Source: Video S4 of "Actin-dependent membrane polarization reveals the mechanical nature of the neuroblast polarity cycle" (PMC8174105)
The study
The authors image the plasma membrane of asymmetrically dividing neuroblasts (neural stem cells) and their progeny in brain explants from third-instar Drosophila larvae, and ask how the membrane behaves through the division cycle.

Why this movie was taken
It tests the role of the actin cytoskeleton using Latrunculin A (LatA), an actin-depolymerizing drug (50 µM in 0.5% DMSO), added during imaging. The title card lists three parts: A, LatA, with GFP-PH and RFP-H2A; B, DMSO (the solvent), same markers; C, LatA, with GFP-PH and mRuby-Lifeact. GFP-PH, driven in the neuroblast lineage by worniu-GAL4, marks the plasma membrane by binding PI(4,5)P2. RFP-H2A marks chromatin; mRuby-Lifeact marks F-actin. Three panels, left to right, appear to be GFP-PH (grey), the red marker (grey) and the merge (green and magenta). A label reads "LatA added". The clock appears to be minutes:seconds. Time-lapse stacks in the study have 41 to 61 planes 0.5 µm apart, taken every 20 s. Scale and projection are not given for this movie.

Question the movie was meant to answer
Does disrupting actin change how neuroblast membrane features look or behave, compared with solvent alone, and what happens to the F-actin signal?

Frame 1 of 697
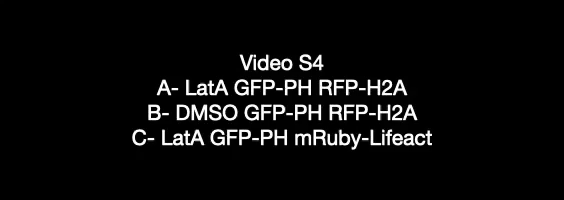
The system is the Drosophila larval brain neuroblast, a large stem cell that divides asymmetrically, renewing itself while budding off a smaller ganglion mother cell from its basal side. Its plasma membrane contains PI(4,5)P2, which GFP-PH binds, so the sensor outlines the neuroblast and its lineage and brightens where membrane is folded or gathered. Beneath it lies the actin cortex, a filament meshwork that turns over constantly. From other work, cortical actin and myosin II set surface tension, support cell rounding and drive cytokinesis, and in neuroblasts polarity proteins such as aPKC gather apically during mitosis. LatA sequesters actin monomers, so filaments that keep disassembling are not replaced and the cortex should thin out within minutes.

The experiment asks whether membrane features depend on that cortex. RFP-H2A reports the cell-cycle stage, DMSO controls for solvent and handling, and mRuby-Lifeact tests whether F-actin is really lost. If actin builds or holds membrane folds and protrusions, they should collapse or stop moving after LatA but persist in DMSO; features held by lipids or adhesion might survive.

No cell is visible yet: this frame only lists the three conditions, so the neuroblasts' starting state is still unknown.

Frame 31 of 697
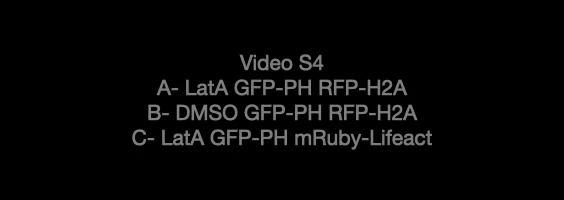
No neuroblast is in view yet; the title text is only fading out, so nothing has been learned about the membrane, chromatin or actin, and the earlier expectations stand untested.

When the first LatA cell appears, its state before the drug will matter most. RFP-H2A should show whether the neuroblast is in interphase, with diffuse chromatin in a nucleus, or in mitosis, with condensed chromosomes, and GFP-PH should show which membrane folds or patches already exist. Because neuroblast membrane and cortex probably change with cell-cycle stage anyway, a change after LatA can be credited to actin loss only if it follows the drug closely and is absent from a DMSO cell at a comparable stage.

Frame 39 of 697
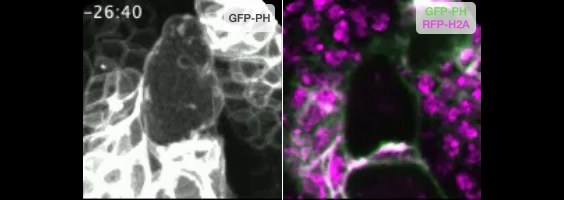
The neuroblast comes into view before any sign of LatA, so this is its starting state. It is a large cell, tapered at one end and pressed against clusters of much smaller cells, some probably its own progeny. GFP-PH shows that its PI(4,5)P2-containing membrane is already uneven, with patches along the edges, small spots and a ring near the tapered end. These are probably folds or short protrusions, though the ring could be a contact with a neighbour. The very bright neighbouring membranes probably reflect tightly packed cells and strong sensor expression, not local PI(4,5)P2 enrichment.

RFP-H2A marks clumped chromatin in many small surrounding nuclei, but the neuroblast has only a faint trace. No condensed chromosomes are evident, which fits interphase, but they could lie outside this optical section. The negative clock counts toward an event not yet identified. One correction: this part has two panels, GFP-PH and the merge, not three.

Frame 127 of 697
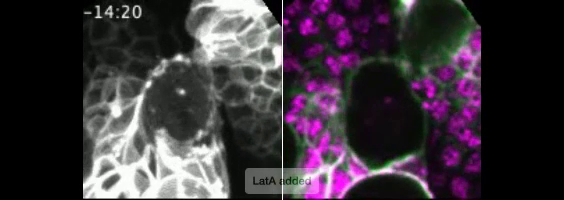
The neuroblast is rounding up while its membrane pulses, and nearly all of this precedes the drug. From about −22:20 to −16:20 its tapered end draws in and the cell becomes shorter and more oval. That fits rounding at entry into mitosis, when actomyosin tension rises in many cell types. RFP-H2A cannot confirm it: the neuroblast shows only faint signal, without recognizable condensed chromosomes.

GFP-PH patches, probably folds or protrusions, gather along the side facing the small bright cells. From about −21:00 they swell and shrink roughly every 80 s, changing shape between 20 s time points while neighbouring membranes stay steady. Elsewhere, neuroblast cortical actin pulses in interphase and becomes more regular near mitosis (PMC8641948). Such pulses probably squeeze these folds, although no marker here reports actin. A spot on the cell face also brightens, and puncta line the retracted end by about −18:20. The ring, visible until about −15:00, is no longer distinct at −14:20. The dark interior in the merge suggests a thin section while the GFP-PH panel shows more of the surface, so the ring and spot probably lie on the near membrane.

"LatA added" begins to fade in only at about −15:00. The rounding, the puncta and the pulsing before that cannot be drug effects.

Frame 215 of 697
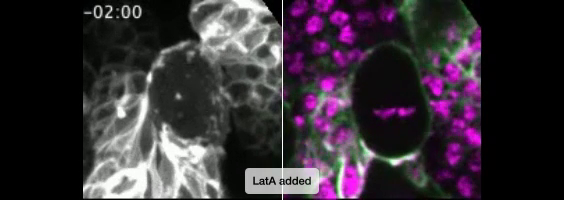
The neuroblast is now in metaphase, so its spindle is still moving chromosomes in LatA. RFP-H2A shows separate condensed clumps by −10:20. They draw together through −06:20 and form a plate across the cell's long axis by −04:00, which tightens by −02:00. This supports reading the earlier rounding as mitotic entry. Congression depends mainly on microtubules and kinetochores, so it does not show that actin is intact.

The membrane, by contrast, almost freezes. The pulsing of the GFP-PH patches dies away within two to three minutes of the drug label. From about −12:40 the patches near the end away from the large neighbour and the spot on the cell face hold nearly the same places, although the spot dims slightly. Loss of actin-driven flow explains this well, because the same cell's patches were changing every 20 s just before the drug. Mitotic entry could also quiet the pulses, so DMSO must show whether such features normally move at this stage.

The neuroblast's opposite end changes from flattened to convex as the large neighbour yields. Mitotic pressure or a weakened cortex in the neighbour could contribute. Without Lifeact here, actin loss remains inferred.

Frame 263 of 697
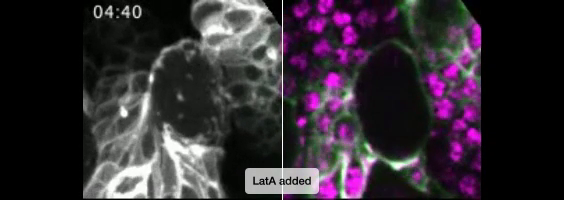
The neuroblast enters anaphase but shows no sign of dividing its cytoplasm, which is strong indirect evidence that LatA has disabled its actin cortex. RFP-H2A shows the metaphase plate giving way to a compact cluster at 00:00, so the clock apparently counts from anaphase onset. By 01:20 two chromatin sets lie well apart along the cell's long axis, as expected from a working microtubule spindle. Only faint traces remain near the two ends at 02:20, probably because the sets have left this thin section.

GFP-PH outlines a smooth, undivided oval through 04:40, without a furrow or clear elongation. In untreated neuroblasts, an actomyosin ring normally indents the membrane within a few minutes of anaphase, offset toward the basal side. Without filaments, myosin II has nothing to contract.

The membrane patches and face spots also largely stay put as the chromosomes separate. Thus existing PI(4,5)P2-rich features can persist while their remodelling stalls; DMSO must show the normal movement.

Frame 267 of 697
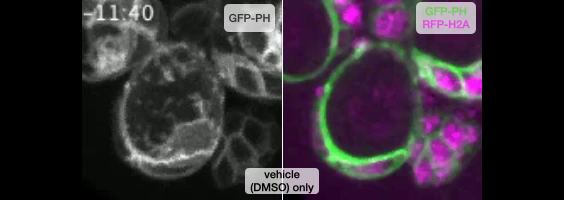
The movie now switches to a different neuroblast, in DMSO, so the change from the last frame is not a response. This control cell has its actin cortex presumably intact and is already large and nearly round. RFP-H2A is faint and diffuse inside it, with no condensed chromosomes evident. If the clock again counts from anaphase onset, −11:40 places it near mitotic entry.

GFP-PH shows irregular patches and short strands across the neuroblast's face, probably folds or short protrusions. They look more extensive than the sparse spots left on the LatA cell, but one frame from a different cell at an earlier stage cannot establish a drug effect. A flattened, chromatin-containing cell caps one end, probably a recent daughter marking the basal side. The bright line between them probably reflects two labelled membranes pressed together, not PI(4,5)P2 enrichment. The smooth grey patch nearby is probably a neighbour's contact seen face-on.

The test is whether these patches move and a furrow forms.

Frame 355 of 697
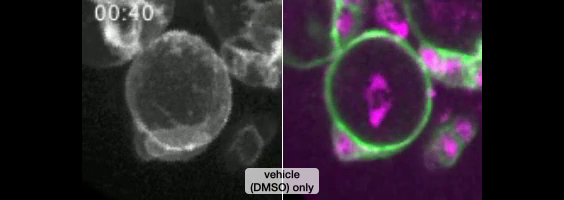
The control neuroblast sweeps its membrane patches toward one pole as it moves from mitotic entry into early anaphase, the movement that had stopped in LatA. RFP-H2A shows condensed clumps by about −07:20, a plate across the cell by about −02:20, and two sets separating toward the capped end and the opposite end at 00:40.

Over the same minutes, GFP-PH patches travel along continuous paths away from the capped end, some by about a third of the cell's diameter between −09:00 and −04:00. By −03:40 most lie near the end opposite the cap, probably apical, as patches and fine puncta, where they stay until about 00:20. From about −08:40 thin strands stretch across the basal half along the same direction, and few remain at 00:40. Cortical flow toward the apical pole probably drags and stretches membrane folds; in other work neuroblast cortical actin flows apically from early mitosis (PMC8641948). Rising tension could flatten some folds too, but the paths show real transport.

The basal contact bulges as the cell rounds and the capping cell shifts aside, so the similar change in LatA need not reflect a weakened neighbour. No furrow is visible yet, so the cytokinesis comparison remains open.

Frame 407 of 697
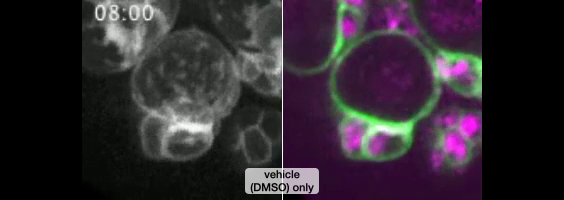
The control neuroblast completes the asymmetric division that the LatA cell failed to start, so the solvent does not explain that failure. By 02:00 it elongates and tapers basally, with one chromatin set against the basal tip. By 02:40 a basally offset furrow cuts in, deepest beside the older daughter. It narrows to a neck by 04:00, and membrane separates the small new ganglion mother cell by about 05:00, as expected of a working actomyosin ring. Whether the final cytoplasmic bridge is cut cannot be seen.

The PI(4,5)P2-rich patches meanwhile reverse direction. Soon after anaphase begins they leave the apical end and stream basally, fastest between about 01:00 and 03:00, spreading over the neuroblast's face by 03:00. After about 04:00 they slow, and they remain scattered at 08:00. Basally directed cortical flow, known for myosin II in anaphase neuroblasts (PMC5680339), probably carries them; stretching of the apical cortex as the cell elongates may help, and new folds may form as well.

The neuroblast's chromatin becomes diffuse, fitting nuclear reformation. The daughters' contact broadens and flattens; its brightness probably reflects paired membranes. The LatA patches' immobility through metaphase and anaphase now looks abnormal.

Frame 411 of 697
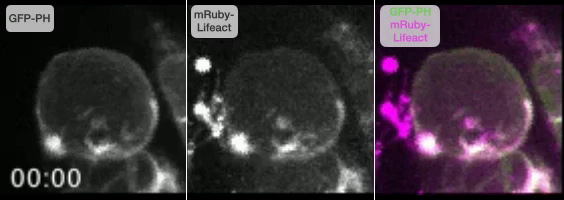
The movie switches to a third neuroblast, from the LatA part with mRuby-Lifeact, so nothing here is a response to the previous frame. No "LatA added" label has appeared, so its actin is probably still intact. F-actin and PI(4,5)P2-rich membrane are concentrated in largely the same places: a thickened strip along one flank, a compact bright spot, and irregular patches near the smaller neighbouring cells, probably progeny. Elsewhere the cortex is thin and weak in both markers. This supports the idea that patches are folds or protrusions with actin inside them, although gathered membrane could also simply carry more cortex. One inner spot is relatively richer in Lifeact, so the overlap is not complete.

The diffuse Lifeact inside is probably unbound probe. Lifeact-bright beads outside the cell lack GFP-PH, so they are probably not neuroblast membrane. Without a chromatin marker, the rounded shape alone cannot fix the stage, and 00:00 need not mean anaphase onset. The test is whether Lifeact fades from these patches before GFP-PH changes.

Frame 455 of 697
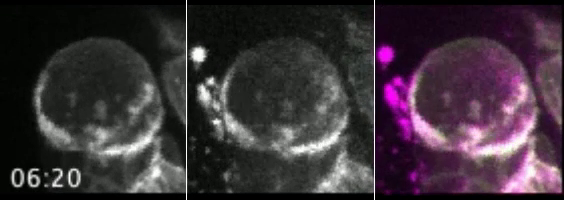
Before any sign of LatA, this neuroblast's cortex beats: a patchy Lifeact cloud sweeps over the cell about every 80 s. It brightens the flank beside the large neighbour, for example near 02:20, 03:40 and 05:00, and the opposite flank about 20 s later, then fades before the next beat. GFP-PH follows the same rhythm on one flank but much more weakly, by about 7% against 20% for Lifeact. These are probably waves of cortical actin assembly; similar pulses cross interphase neuroblasts and become regular near mitosis (PMC8641948). Some of the diffuse Lifeact I called unbound is therefore probably cortex seen face-on.

More slowly, cortex and membrane reshape together. The compact spot rich in F-actin and PI(4,5)P2 lengthens along the cell edge from 01:00 to 03:00, then spreads up the flank as a strip by about 04:20. Patches facing the smaller cells become a thick arc, and the outline becomes rounder. The markers change in nearly the same places, fitting actin that gathers or folds membrane, though correlation alone cannot show which leads. Two inner spots stay nearly in place, so the waves do not carry every feature with them.

Repeated waves favour interphase or the approach to mitosis, but the stage remains unproven.

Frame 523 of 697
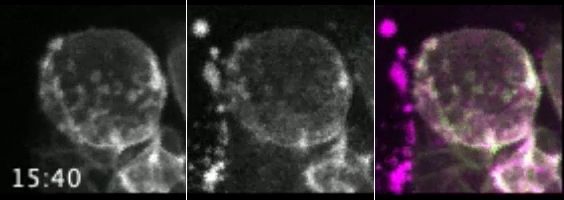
The neuroblast keeps remodelling its cortex, breaking large membrane reserves into many small ones while actin waves continue on at least one flank. The thick arc facing the smaller cells and the flank strip, rich in both GFP-PH and Lifeact at 06:20, start to fragment by about 08:00. Spots and short strands then spread over that half of the cell and climb both flanks toward the free side, so little of their pattern survives even a few minutes. Actin turnover and local contraction probably gather and release folds, and cortical flow may spread them; climbing on both flanks at once argues against the cell simply rolling.

The cell's free side also becomes unsettled: it turns angular by about 12:20, shows small bumps near 14:00 and is flatter and smoother at 15:40. These could be brief ruffles or small blebs. This irregular shape, without a furrow or chromatin marker, fits interphase at least as well as mitotic entry.

At 15:40 many face spots remain clear in GFP-PH but are weak in Lifeact, while the flank patch keeps both. Lifeact has dimmed gradually over this interval, and so have the Lifeact-bright beads outside the cell. Bleaching or a change of focus therefore probably contributes, and with no LatA label yet this is not drug-induced actin loss.

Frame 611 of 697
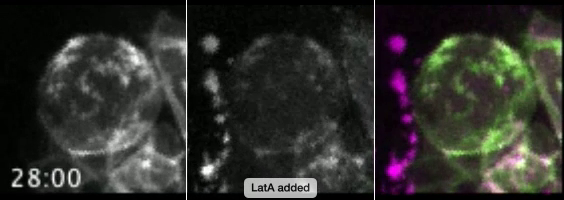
LatA strips F-actin from the neuroblast's cortex while its PI(4,5)P2-rich patches survive. Just before the drug, the cortex is still vigorous. By 18:00 a bleb balloons out beside the progeny within 20 s, bright in GFP-PH but poor in Lifeact. Lifeact fills it by 18:40, and by 19:40 it is gone. This is the usual bleb cycle: membrane inflates ahead of the cortex, then actin reassembles beneath it and pulls it back (PMC4632591).

"LatA added" fades in from about 20:20, yet the cortex keeps working for about four minutes. Broad Lifeact-poor bulges swell on the side away from the progeny near 20:40 and 23:00, and a Lifeact-rich domain swings between the progeny-facing side and the lower free flank until about 24:20. It then settles beside the progeny, is still clear at 25:40, and fades to a trace by 28:00. Lifeact had dimmed before the drug, so some bleaching is likely, but the external beads now hold steady, pointing to real filament loss.

GFP-PH patches keep reshuffling until about 24:30, then become nearly still by 26:00 as the Lifeact fades. Actin thus seems needed to move these folds, but not to hold them over minutes. The angular outline relaxes into a near-sphere, probably because uneven cortical pulling stops. The progeny keep more Lifeact, perhaps through more stable filaments or slower drug entry.

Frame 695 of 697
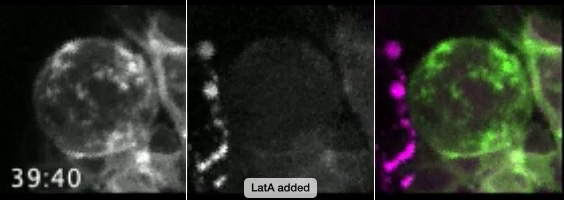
The neuroblast and its progeny have now lost nearly all visible F-actin, yet the neuroblast keeps its PI(4,5)P2-rich membrane patches. Its cortical Lifeact fades to near background by about 35:00, with only a trace along its underside. The progeny's filamentous Lifeact blurs and dims more gradually, mostly from about 28:00 to 35:20, so their earlier retention was a delay, from slower drug entry or filament turnover, rather than resistance. The Lifeact-bright material outside the cell stays bright, arguing against a general loss of focus or detection. No actin wave is detectable any more.

GFP-PH patches near the free side and across the face hold nearly the same arrangement for over 11 minutes, whereas before LatA little of the pattern survived four. A curved strand on the face gradually breaks into spots, so slow relaxation continues. Actin therefore drives the rapid remodelling, while the stalled folds probably persist through membrane curvature, lipids or other scaffolds.

The adjacent large cell's straight edge bows and thickens, and the progeny's boundaries blur, probably as cortical tension falls. The neuroblast stays round without a furrow, but its unknown stage makes that uninformative about cytokinesis.

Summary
The neuroblast carries PI(4,5)P2-rich patches, probably folds or short protrusions, which a working actin cortex continually reshapes. In DMSO, patches travel toward the probable apical end during early mitosis, mostly between −09:00 and −03:40. After anaphase begins they reverse, stream basally and cover the cell by 03:00, as a basally offset furrow cuts in by 02:40 and separates a small daughter by about 05:00.

In the LatA part, another neuroblast's patches pulse about every 80 s before the drug label appears at about −15:00. They are almost frozen by −12:40. The cell still aligns its chromosomes by −04:00 and separates them by 01:20, as expected of a working spindle, but no furrow forms through 04:40.

In the third neuroblast, actin waves cross the cortex about every 80 s, membrane patches reshuffle, and a bleb inflates and retracts at 18:00 to 19:40. LatA is labelled from about 20:20. A Lifeact-rich domain still swings until about 24:20, then fades to a trace by 28:00, and the patches become still at about the same time. They keep nearly the same arrangement through 39:40. Actin therefore appears to drive their movement, whereas something else holds them.

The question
The movie answers the question partly. Lifeact loss is clear (frames 523, 611 and 695), and the same neuroblast's patches stop remodelling but persist. In the mitotic LatA cell, patches that pulsed before the drug (frame 127) stay still and no furrow forms (frames 215 and 263), whereas DMSO shows apical gathering, basal return and division (frames 355 and 407). Actin is thus needed for membrane dynamics and probably cytokinesis, but not for short-term patch persistence.

Each condition shows one cell, the Lifeact neuroblast's stage is unknown, and it has no DMSO counterpart. Its Lifeact had already dimmed before LatA, probably partly by bleaching or focus, so the size of the drug's effect is uncertain, although external beads held steady afterwards. Whether actin builds new patches remains open.

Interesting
1. Patches outlast most detectable F-actin by over 11 minutes, although a strand slowly breaks into spots. Persistent membrane patches were also reported after Latrunculin B in dividing neuroblasts (PMC10331462). Curvature, lipids, septins or residual LatA-resistant filaments could hold them; the cause is a guess. Electron microscopy, septin imaging and drug washout could test it.

2. Before LatA, Lifeact brightens one flank and then the other about 20 s later, repeating every 80 s or so, and GFP-PH follows only weakly. The first LatA cell's membrane pulses with the same rhythm, so a shared actin oscillator may squeeze folds wherever they are attached. I am confident of the rhythm, less of a single travelling direction, because images come only every 20 s. Faster whole-cell imaging with myosin II and a second membrane marker could test this.

3. The control's patches stream over its face as the furrow forms. They could be a membrane reserve for the extra surface that division requires, but I doubt it is essential: neuroblasts with Arp2/3 inhibited and protrusions lost still divide (PMC10331462). Measuring surface area and membrane tension, with exocytosis blocked, could settle how much the folds supply.

